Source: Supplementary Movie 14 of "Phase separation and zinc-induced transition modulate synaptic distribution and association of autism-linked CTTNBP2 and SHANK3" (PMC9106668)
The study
The authors examine the physical state of CTTNBP2, a neuron-specific protein, in cell lines, in solution and in cultured neurons, and test whether zinc and autism-linked mutations affect it.

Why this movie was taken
It belongs to a set of photobleaching (FRAP) recordings in transfected COS1 cells, which do not make their own CTTNBP2. This one shows wild-type CTTNBP2 without added metal, the comparison for the M120I mutant with and without zinc. Green is GFP fused to CTTNBP2, so brightness reports where the tagged protein is. Single panel, single confocal focal plane, live at 37 °C. By the methods, 15 scans precede a brief 488 nm bleach pulse on a small spot, followed by 385 scans at low laser power (400 frames in all). The frame interval is either 270 ms (stated for the M120I mutant) or 860 ms (stated for other groups); which applies here is unsure. No clock is printed. A red scale bar is at lower right; its label is too small to read reliably.

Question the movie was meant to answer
What happens to the GFP signal in the bleached area over time, and how fast and how completely does it change?

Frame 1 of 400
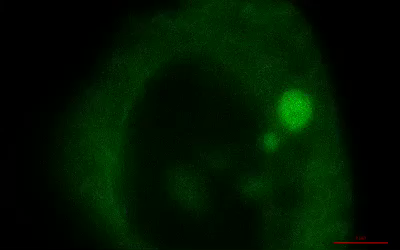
This COS1 cell is holding wild-type GFP-CTTNBP2 in two pools: a dilute one spread through the cytoplasm and a dense one gathered into compact bodies. The large dark oval is most likely the nucleus, which largely excludes the protein, while faint blurred patches over it are probably cytoplasmic protein or condensates above or below the focal plane. Between nucleus and cell edge sits one large, smooth, slightly oval body, nearly even in brightness and about 1.2 times longer than wide, with a smaller, dimmer one beside it.

CTTNBP2 normally works in neurons, where it binds cortactin and supports dendritic spines. In earlier work its N-terminal coiled coil drives self-association and the rest is predicted to be mostly disordered [PMC7654188], features that could let it condense through many weak contacts. COS1 cells make none of their own, so these bodies reflect the introduced protein, probably helped by overexpression.

The rounded outline suits a liquid-like condensate shaped by surface tension, but a gel or a rounded aggregate could look the same. The bleach will test mobility: if molecules swap with the cytoplasm or mix within the body, unbleached protein will refill the spot; if they are locked together, the spot will stay dark. Recovery would not by itself prove phase separation, since ordinary FRAP does not distinguish it from binding to clustered sites [PMC9758202]. This is a pre-bleach scan and sets the baseline.

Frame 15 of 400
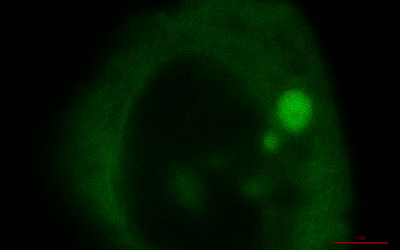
CTTNBP2 holds a steady distribution through the pre-bleach scans. The large body keeps its size, its slightly oval outline and its brightness, and the smaller one beside it and the dilute cytoplasmic pool also show no clear change. Over roughly 4 or 12 seconds, depending on the frame interval, neither body visibly grows, shrinks or moves. The large body is not perfectly uniform: taken over all these scans, a faint zone just off its centre is about 5% dimmer than the material around it. CTTNBP2 may be slightly less dense there, and any dip seen at that place after the bleach has to be judged against it.

The two neighbours stay separate, which is weak evidence about their material state: liquid droplets fuse only if their surfaces touch, and the interval is short. The constancy cannot tell a fluid from a solid, because molecules could be entering and leaving at equal rates or sitting locked in place. It does show that the low-power scans cause little fading, so a sudden local loss at the upcoming bleach could be attributed to the pulse, and any later refilling mainly to movement of CTTNBP2 molecules.

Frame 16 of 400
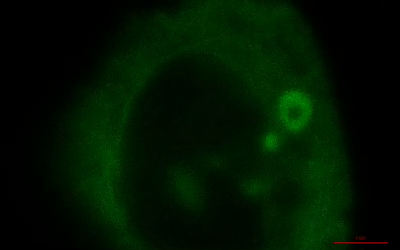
The CTTNBP2 body still holds its protein, but GFP on many of the molecules at its centre has just been destroyed by the bleach pulse. The core has fallen to about 44% of its earlier brightness, yet it remains well above the dilute cytoplasm, leaving a ring of brighter CTTNBP2 inside an essentially unchanged outline. The smaller neighbour and the dilute pool keep their signal, so the loss belongs to this body and is not a fade of the whole cell.

The loss is wider than the hole. The ring is about 30% dimmer than before the pulse, and the body as a whole has lost about a quarter of its signal in one step. The edges and out-of-focus cone of the bleach beam probably reached it, or some bleached molecules may already have swapped outward during the pulse; one scan cannot separate these. The hole nonetheless remains distinct, so CTTNBP2 has not fully mixed across the body during the pulse and first scan, as freely diffusing protein probably would have. That fits a crowded, self-associating material, whether viscous liquid, gel or solid. The surviving ring, unbleached parts of the body outside the focal plane and the cytoplasm are now the possible sources for refilling.

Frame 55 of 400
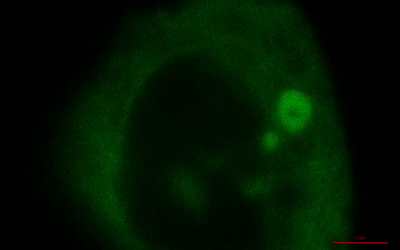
Fluorescent CTTNBP2 is moving into the bleached core, so at least part of the protein in this body is mobile. The hole has narrowed and become shallower over the roughly 10 or 34 seconds since the bleach, depending on the frame interval: the core has climbed from about 44% to 65% of its pre-bleach brightness, most of it in the first half, and a dimple remains.

The surrounding ring has brightened too, from about 69% to 81%, instead of dimming, and the whole body has gone from about 73% to 84%, with its rise nearly finished by now. Internal mixing within this plane alone would spend the ring's signal to fill the core and leave the total unchanged, so fluorescent CTTNBP2 is probably also entering from the cytoplasm or from parts of the body above and below the focal plane. The small neighbour shows no clear loss. The body keeps its size and outline, which fits exchange of bleached for unbleached molecules rather than net growth.

A fully locked solid now looks unlikely, but a viscous liquid or a dynamic gel could both refill this way. The remaining dimple may be slow exchange or an immobile fraction, and the faint dimmer zone present there before the pulse contributes a little to it.

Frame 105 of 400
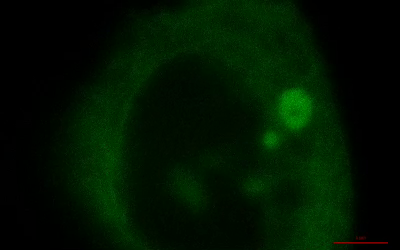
CTTNBP2 is now mainly redistributing inside the body rather than being gained by it. Over another 14 or 43 seconds, depending on the frame interval, the body's total signal barely rises and stands near 85% of its pre-bleach level, and the ring is also level. The core still climbs, from about 65% to 70%, and its dip becomes slightly shallower, now about 24 or 77 seconds after the pulse. Filling at the centre while the total stays flat is what internal mixing would do.

The early supply of fluorescent protein from outside the imaged material has therefore nearly stopped, even though the cytoplasm and the small neighbour remain fluorescent. Either some of the body's CTTNBP2 exchanges with the cytoplasm very slowly, or the early supply came mostly from unbleached parts of the same body above and below the focal plane.

The last dip lies where the bleach was deepest, so its position alone does not reveal a special core. Slow mixing through a crowded, self-binding network or a less mobile fraction could both leave it. The body keeps its approximate size and rounded outline, and its smaller neighbour stays separate without clear fading, so the refilling is not explained by growth or by a drain on that neighbour.

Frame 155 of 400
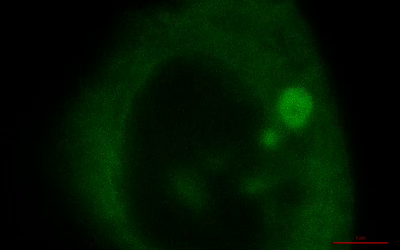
CTTNBP2 is still mixing into the body's core, now very slowly. Over these 14 or 43 seconds, depending on the frame interval, the core rises only from about 70% to 72% of its pre-bleach brightness, while the body's total stays at about 85%. A shallow dip remains about 38 or 120 seconds after the pulse. This continued filling weakens the idea of a large immobile fraction at the core and fits slow movement through a self-binding network, although a smaller locked fraction could still hide in the dip.

A nearly even body is not the same as complete recovery. Mixing within the body can erase the dip while bleached molecules remain, now spread throughout, and that is what the flat total suggests: about 15% of the body's signal has not come back and is not being restored at a visible rate. Some CTTNBP2 therefore seems to stay in the body for longer than this recording has so far lasted.

The body keeps its rounded outline and approximate size, so its shape persists while molecules rearrange within it. The smaller neighbour remains separate; it looks slightly less crisp, but a small focus shift could explain that, so it is not evidence of protein loss.

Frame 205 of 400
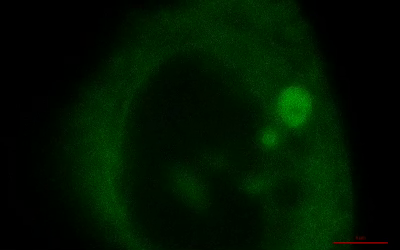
CTTNBP2 in the large body is close to a plateau. The shallow dip at the former bleach centre hardly changes over these 14 or 43 seconds, depending on the frame interval, about 51 or 163 seconds after the pulse. The core has reached about 74% of its pre-bleach brightness, so roughly half of the signal it lost has returned, although most of the contrast between hole and ring has gone. Much of the core protein has therefore exchanged, but partly with a body that now carries bleached molecules of its own.

What is left of the dip could be a fraction held in longer-lived contacts, the slow tail of mixing as the remaining difference runs down, or simply the faint dimmer zone that was there before the bleach; these probably combine.

The body keeps its size and rounded outline, so the dense pool persists while its molecules exchange. The smaller neighbour is still slightly soft, but its signal is almost unchanged, which fits a focus shift and argues against it having lost protein to the larger body. Both bodies have crept a short distance in the same direction, and they remain separate with no sign of fusion.

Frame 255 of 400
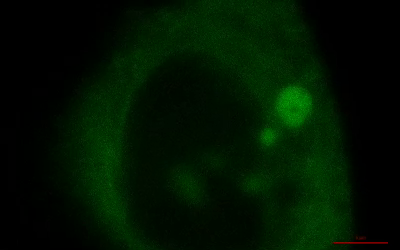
CTTNBP2 mixing in the large body has now all but levelled off. The core stands at about 75% of its pre-bleach brightness and the whole body at about 85%, and neither changes clearly over these 14 or 43 seconds, depending on the frame interval. The shallow dip stays at the former bleach centre about 65 or 206 seconds after the pulse, with about the same depth as before.

Part of this dip is not a bleach scar at all. The same zone was about 5% dimmer than its surroundings before the pulse, and it is now about 11% dimmer, so roughly half of what remains is probably structure that already existed, such as slightly less dense material. The other half fits a minor fraction of CTTNBP2 held by long-lived contacts, or a very slow tail of mixing.

The surrounding material stays bright and rounded. The smaller neighbour looks more compact than in the previous interval, probably because the focus has shifted slightly, and it has not drained into the large body.

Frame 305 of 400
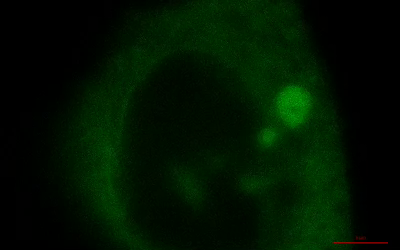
CTTNBP2 in the large body did not visibly change over these 14 or 43 seconds, depending on the frame interval. The core remains at about 75% of its pre-bleach brightness and the body at about 85%, some 78 or 249 seconds after the pulse. In single scans the shallow central dip is sometimes hard to pick out from the noise, but over several scans its depth is the same. The system has reached a balance in which the mobile protein has already mixed and the remainder turns over too slowly to see.

The missing signal is not confined to the dip. Compared with its own pre-bleach pattern, the body is dimmest at the bleach centre and recovers gradually better toward its edge. A fraction of CTTNBP2 held in long-lived contacts would keep such an imprint of the beam, although slow fluorophore damage effects cannot be excluded.

The body stays compact and bright, and its slightly narrower lower end is much the same as in earlier scans, so it is not a sign of flow. The smaller neighbour remains separate and shows no sustained loss.

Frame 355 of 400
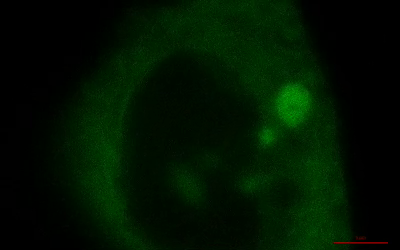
CTTNBP2 in the large body remains on its plateau through these 14 or 43 seconds, depending on the frame interval. The core stays at about 75% and the whole body at about 85% of pre-bleach brightness, about 92 or 292 seconds after the pulse, and the shallow dip at the former bleach centre keeps the same depth. Its apparent strength differs between single scans only by noise.

Because this level has held without a trend, a minor fraction in long-lived contacts is now more likely than exchange still running down, together with the faint dimmer zone that preceded the bleach. The neighbour and the cytoplasm near the body have faded little, so scanning is unlikely to be hiding a large continuing gain.

The cell edge beside the bodies has drawn in slightly, and both bodies have shifted a short way with similar direction, probably carried by the cell rather than moving on their own. The large body stays slightly egg-shaped, without progressive change. This could be local crowding or imperfect relaxation of a viscous or gel-like material. Its smaller neighbour stays separate, with no sign of fusion.

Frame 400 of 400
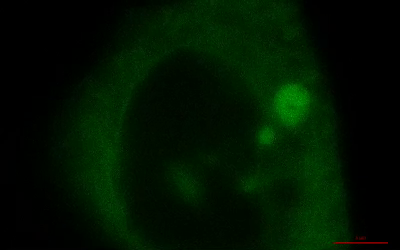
CTTNBP2 ends the recording at its plateau, with recovery substantial but incomplete. About 104 or 330 seconds after the pulse, depending on the frame interval, the core holds close to three quarters of its pre-bleach brightness, so it has regained about half of what it lost, and the body as a whole holds about 85%. Neither gains during these last 12 or 39 seconds. The shallow dip is visible in the final scan; about half of its depth matches a dimmer zone present before the bleach, and the rest has neither filled nor moved within the body.

The smaller neighbour keeps about 96% of its signal, so fading from scanning accounts for little of the shortfall. A fraction of CTTNBP2 therefore probably stays in the body through long-lived contacts, exchanging little with the cytoplasm in this time.

Fast early refilling followed by a lasting shortfall fits a viscous or gel-like condensate, or a mixture of mobile and slow molecules, better than a locked aggregate. The body keeps its slightly egg-shaped outline, and its neighbour persists without fusing. Absolute rates still need the true frame interval, and this wild-type recording cannot by itself show any effect of mutation or zinc.

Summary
In this COS1 cell, introduced GFP-CTTNBP2 divides between a dilute cytoplasmic pool and dense, rounded bodies, probably held together by many weak self-contacts. The pools stayed steady through the 15 pre-bleach scans (about 4 or 13 seconds, at 270 or 860 ms per frame), and the largest body already had a slightly dimmer zone just off its centre. The pulse then cut the core to about 44% of its brightness, still above the cytoplasm, and took about a quarter of the whole body's signal (frame 16). Core and ring both brightened over the next 10 or 34 seconds (frame 55). After that the body's total stayed near 85% of its starting level while the core went on filling slowly, which points to mixing inside the body. By roughly frame 230 the core had levelled at about 75%, and a steady shallow dip lasted to the end, about 104 or 330 seconds after the pulse. The body kept its approximate size and slightly oval outline; its smaller neighbour neither fused nor visibly drained, and both shifted slightly together. Much of the CTTNBP2 is therefore mobile within a persistent body, with a slower fraction, which fits a viscous or gel-like condensate; recovery alone does not prove phase separation [PMC9758202].

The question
The bleached area loses GFP signal abruptly, refills quickly and then slowly, and stops short of full recovery. The core regains about half of what it lost, with half of that gain made in about 18 scans (5 or 15 seconds); the whole body makes half of its gain in about 8 scans (2 or 7 seconds). These values come from one body in one cell and are not corrected for fading, which is small: the neighbour keeps about 96% of its signal. Frames 1 and 15 give the baseline, 16 the loss, 55 the early recovery, 105 and 155 the slow filling of the core at constant total, and 255 to 400 the plateau. The frame interval changes every rate about threefold. The M120I recordings of the same set also have 400 scans, whereas two other wild-type recordings have 200, which leans toward 270 ms here but does not settle it.

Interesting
First, the body stops regaining signal at about 85% while its neighbour and the cell as a whole stay close to their starting levels, and the core keeps filling after the total is flat. Early supply may come mainly from unbleached parts of the same body above and below the focal plane, with slow exchange across its surface. The pattern is fairly sure, the cause is not; bleach an entire body versus half of one, in z-stacks.

Second, about half of the final central dip was there before the bleach, so it is partly structure, not an immobile core. The rest belongs to a broad shortfall, deepest at the bleach centre and shrinking toward the edge, which could be CTTNBP2 in long-lived contacts or bleach damage. Confidence is moderate; bleach away from the dim zone or at lower power, and image a second, unbleached label on CTTNBP2.

Third, the two close neighbours never fuse, and the large body stays slightly oval from the first scan to the last. Gel-like material, separation in depth or a cytoskeletal or membrane barrier could each explain this. Confidence is low; try longer 3D imaging, actin, microtubule and membrane markers, and optical tweezers to push bodies together.

